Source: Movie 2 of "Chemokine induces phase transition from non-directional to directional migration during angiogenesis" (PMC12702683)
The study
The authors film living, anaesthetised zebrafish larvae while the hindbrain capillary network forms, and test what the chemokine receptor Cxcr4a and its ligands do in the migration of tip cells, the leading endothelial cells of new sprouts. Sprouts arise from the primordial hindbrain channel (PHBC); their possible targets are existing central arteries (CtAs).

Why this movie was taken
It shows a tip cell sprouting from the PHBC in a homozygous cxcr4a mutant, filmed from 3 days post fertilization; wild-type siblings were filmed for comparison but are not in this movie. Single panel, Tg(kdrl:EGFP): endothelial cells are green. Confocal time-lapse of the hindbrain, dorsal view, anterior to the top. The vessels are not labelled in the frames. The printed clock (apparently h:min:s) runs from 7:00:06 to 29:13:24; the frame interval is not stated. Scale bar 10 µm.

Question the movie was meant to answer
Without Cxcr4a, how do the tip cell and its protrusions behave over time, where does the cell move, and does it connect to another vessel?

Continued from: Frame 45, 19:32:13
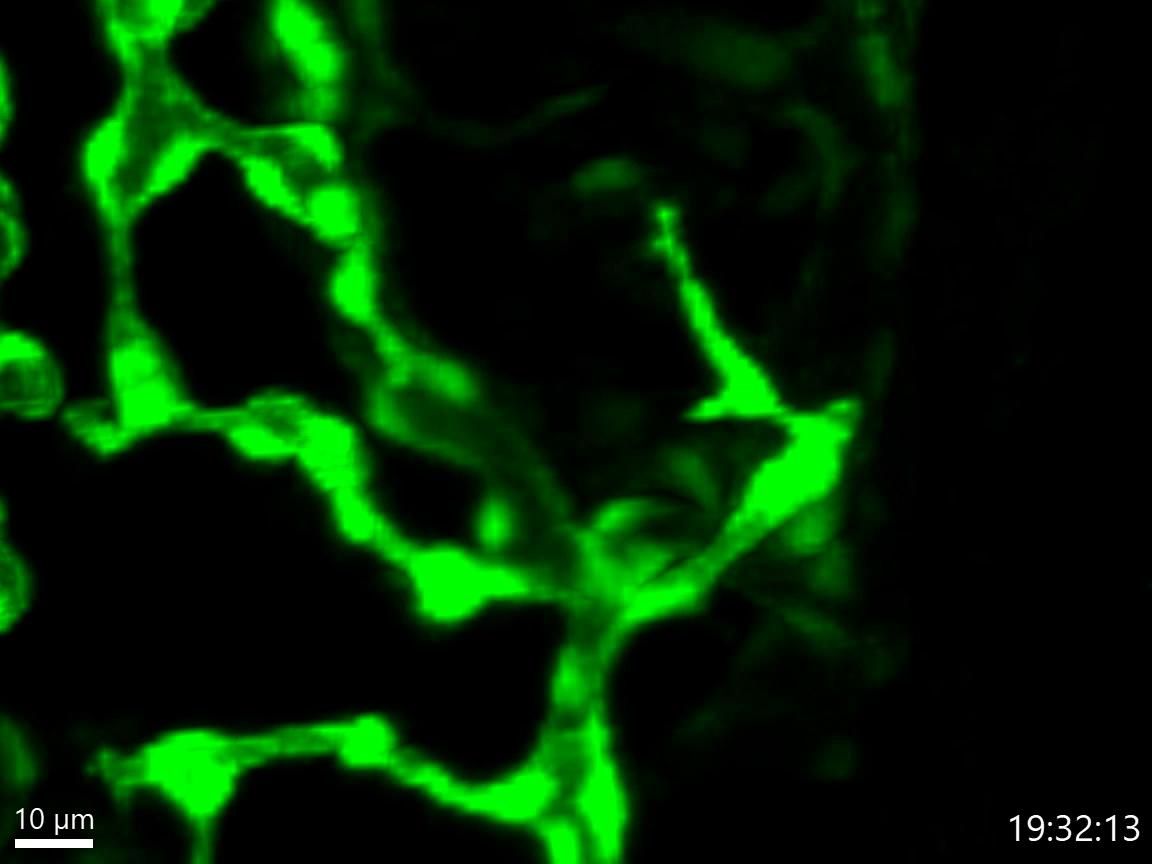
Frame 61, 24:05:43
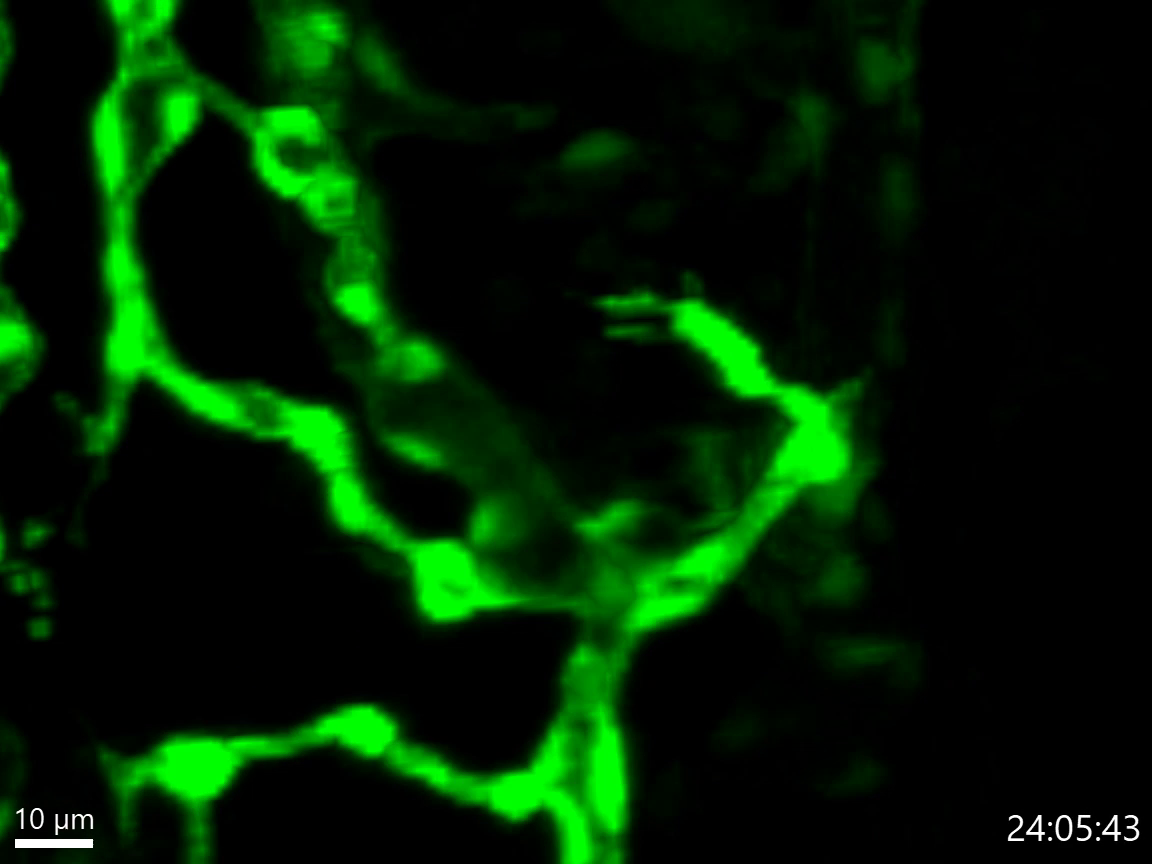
The tip cell holds its long anterior arm for about two hours, then trades reach for bulk and swings its front toward the midline. The arm peaks a few micrometres above 30 µm around 20:06, when its tip overlaps a dim, probably out-of-plane body, and stays near 30 µm until about 21:31. It then draws back, and by 22:23 it is a shorter, thicker arm ending in splayed filopodia. The anterior filopodia then mostly retract while two nearly parallel ones, about 8-10 µm long, point toward the midline, and the thick arm fills in to about 18 µm. The mass behind it becomes more compact, so cytoplasm, or perhaps a cell body, has probably moved forward. This extends the seesaw: without Cxcr4a, the cell can hold a direction for a while, then reorients, and the sprout still ends blind, about 20 µm short of the nearest clearly visible vessel on that side.

In the network, an endothelial bulge stretches anteriorly along its thin segment, arguing against my earlier suggestion of pruning there. Its side process extends posteriorly with a fine thread. Nearby, a rounded endothelial profile at the edge of the view breaks into bright beads from about 22:40, probably a dying cell. The dim anterior process thickens but stays blind. The T-shaped structure's bridge persists, without a visible lumen.

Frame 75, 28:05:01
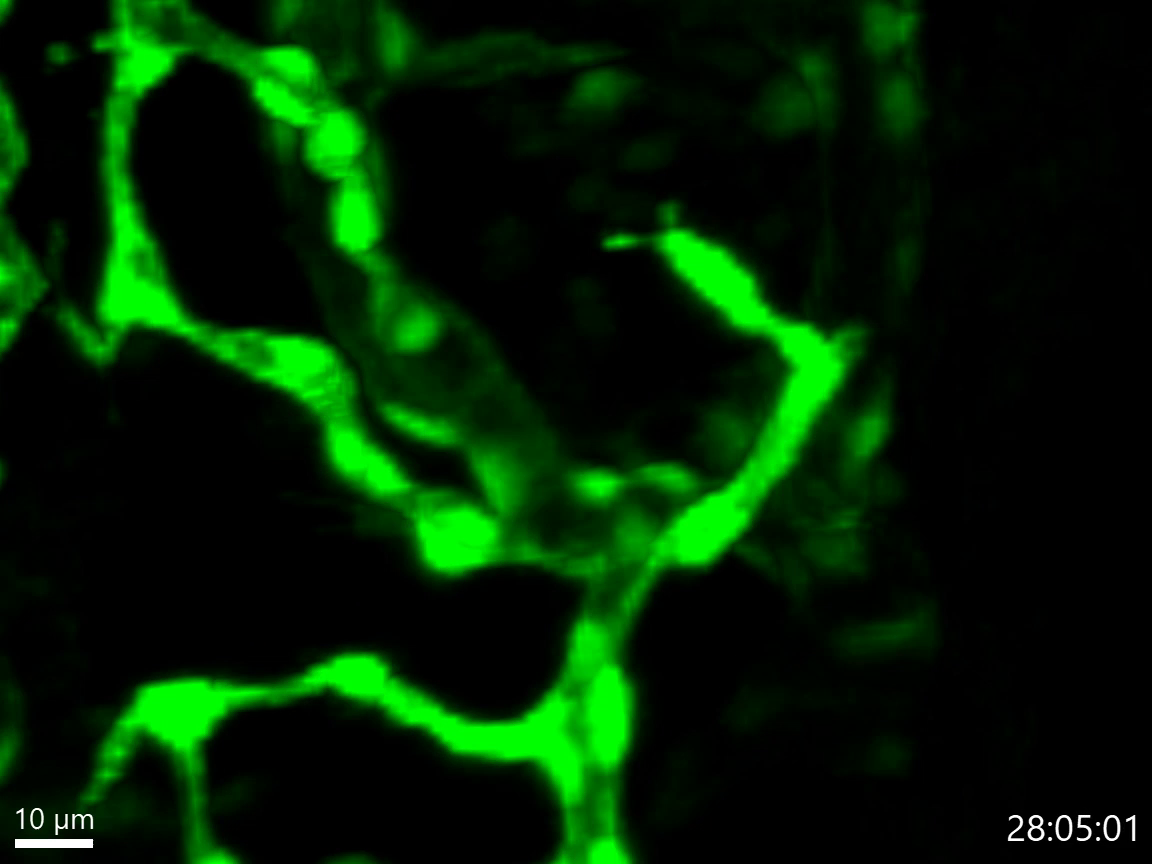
The tip cell lets the sprout behind it catch up, while its reach toward the midline comes and goes. After allowing for the anterior drift of the tissue, the arm and the bend behind it advance only about 3-4 µm in four hours. The compact mass at the bend spreads into a long, thick stalk, and a bulge at its base moves about 7-8 µm outward, leaving a thinner neck to the parent vessel. Cytoplasm, or a follower cell, is probably moving into the sprout. The paired filopodia give way to a single process about 15 µm long by 26:22, which then shortens to roughly half that. So without Cxcr4a the sprout keeps a midline-facing front for hours, steadier than before, yet still ends blind.

Elsewhere, the anterior node of the network suddenly becomes a bright, lobed mass at 25:14 and sheds beads from about 26:05, probably another dying endothelial cell, while a thinner vessel remains in place. The network bulge's side process swings toward the neighbouring vessel and may touch it. The T-shaped structure's bridge is now evenly filled and about 4 µm wide, still without a visible lumen; the thinnest stretch is the arm between its node and the swelling, about 2.4 µm. On its far side, the node extends a process posteriorly that thickens and ends blind.

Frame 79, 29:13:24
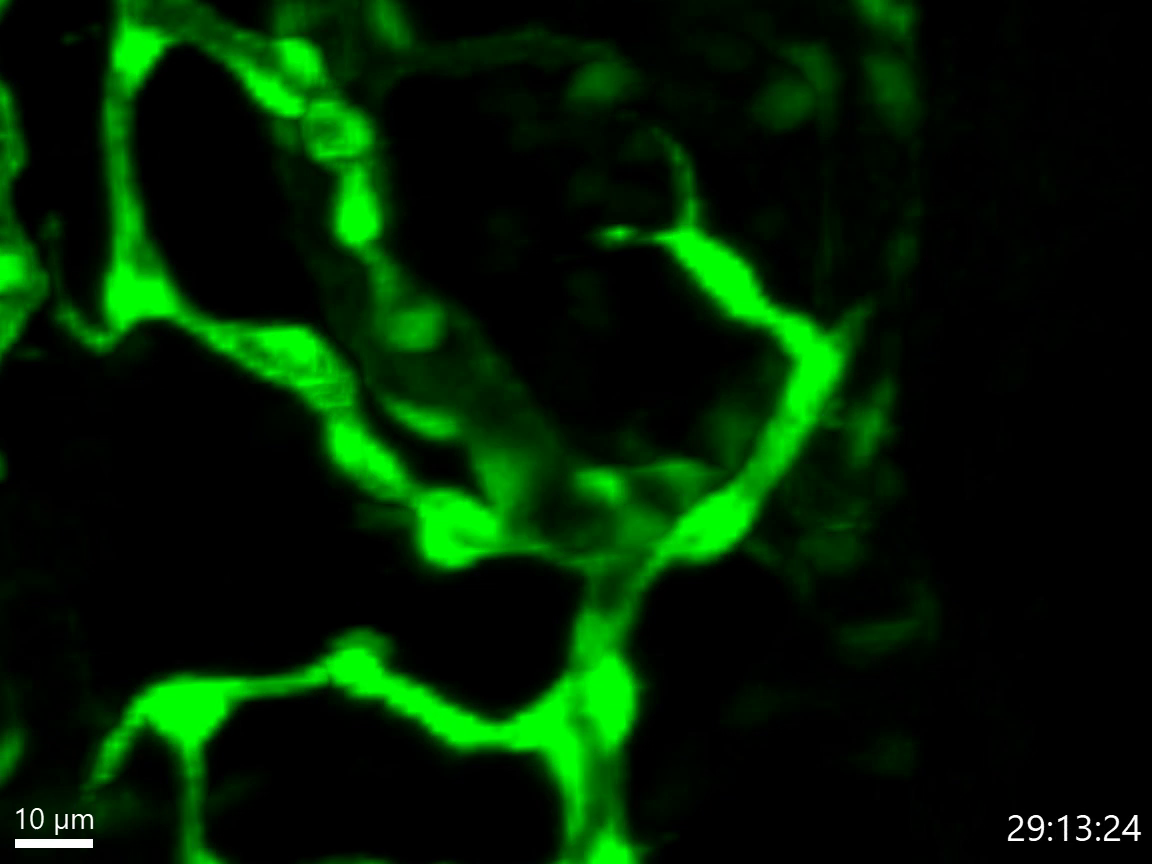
The tip cell again divides its effort between two directions: it raises a new anterior protrusion while keeping its midline-facing one. The new process grows mainly after 28:22, from a stub of about 3 µm to a curved, tapering process of 12-13 µm, probably driven by actin assembly at its tip. The midline process stays at about 8-9 µm, while the arm behind becomes slightly slimmer without net advance. The lateral point at the bend also lengthens a little. The steadier midline bias in my last note was therefore not a commitment.

The new process ends roughly 10 µm from the tip of the dim process that the anterior network has sent into the same space. No contact is visible, and the two probably lie at different depths.

By the end, this mutant cell has extended, reinforced and redirected fronts, yet its sprout still ends blind. Cxcr4a thus seems dispensable for protrusion but may help the cell hold a direction or find a target; only the wild-type comparison can test that.

The T-shaped structure's bridge persists without a visible lumen. A network endothelial bulge shows its dim core again at 28:39 after losing it at 28:05. Such flicker is more likely a change in focus or brightness than a lumen opening.

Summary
A new brain vessel forms when a tip cell leaves its parent, probes with actin-driven filopodia, joins a target and then opens a lumen. In this cxcr4a mutant the early steps work. The tip cell pulls its body forward by 7:17, then pauses with a two-pronged front until about 8:42. By 11:16 it has built most of a 25 µm anterior arm. Meanwhile a bright mass, probably a follower's cell body, travels about 25 µm along the stalk between 10:08 and 15:32 and packs in behind the tip. Two fronts then seesaw: a curling side arm dominates near 18:24, then an anterior arm of 30 µm or more from about 19:15 to 21:31, then a thick, presumably midline-facing arm by 24:05. A new anterior process grows after 28:22. The sprout nearly doubles, from about 35 to 65 µm along its path, after a peak near 75 µm around 20:06. It still ends blind at 29:13. Meanwhile, a second, T-shaped sprout swells toward its neighbour from about 11:30. The faint thread between them has become a continuous bridge by 14:07, which widens to about 4 µm without a visible lumen.

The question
Partly answered. The followed tip cell keeps making filopodia and stout arms but repeatedly redirects them (8:08, 12:41, 19:15, 24:05, 29:13). It moves outward from its parent, then bends anteriorly and, probably, toward the midline. I see no contact with another vessel. Cxcr4a is therefore not required for protrusion or for some migration. Redirecting alone is not abnormal: in the paper's Movie 1, a tip cell of a larva not described as mutant also swings its front for hours, but from about 7:50 elapsed its nucleus moves steadily up the sprout, and by 19:00 its tip reaches another vessel. The mutant shows no such sustained commitment in 22 hours, which fits poor steering or target finding. In regenerating fins, cxcr4a mutant tip cells likewise keep migrating but fail to turn medially (PMC4275597). One cell of each kind, in different reporter lines, cannot prove the difference or exclude a delay. The vessels are unlabelled, so the PHBC origin is presumed. If the intended cell is the T-shaped sprout, the answer to connection reverses.

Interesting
1. The T-shaped sprout appears to connect without Cxcr4a, although a thread already spanned the gap at 7:00. The kymograph shows signal persisting there after the arm arrives; its late shift is mostly tissue drift. Cxcr4a may matter only for certain targets. The lasting bridge is fairly certain, true junctions are not. Test with a junction marker and microangiography.

2. The two fronts often grow at each other's expense, which suggests competition for actin machinery or cytoplasm, with Cxcr4a perhaps stabilizing the winner. The alternation is clear, the mechanism a guess. Test with an endothelial F-actin reporter, comparing protrusion lifetimes and direction in mutants and wild-type siblings.

3. Masses move up the stalk although the tip finds no target: one early, and a second by about 8 µm between 24:05 and 29:13, as the stalk's base narrows. Followers may therefore advance without Cxcr4a, and may leave faster than the parent replaces them, risking detachment, or the neck may simply be stretching. The movement and thinning are fairly certain, their meaning is not. Test with nuclear and membrane markers and longer imaging.

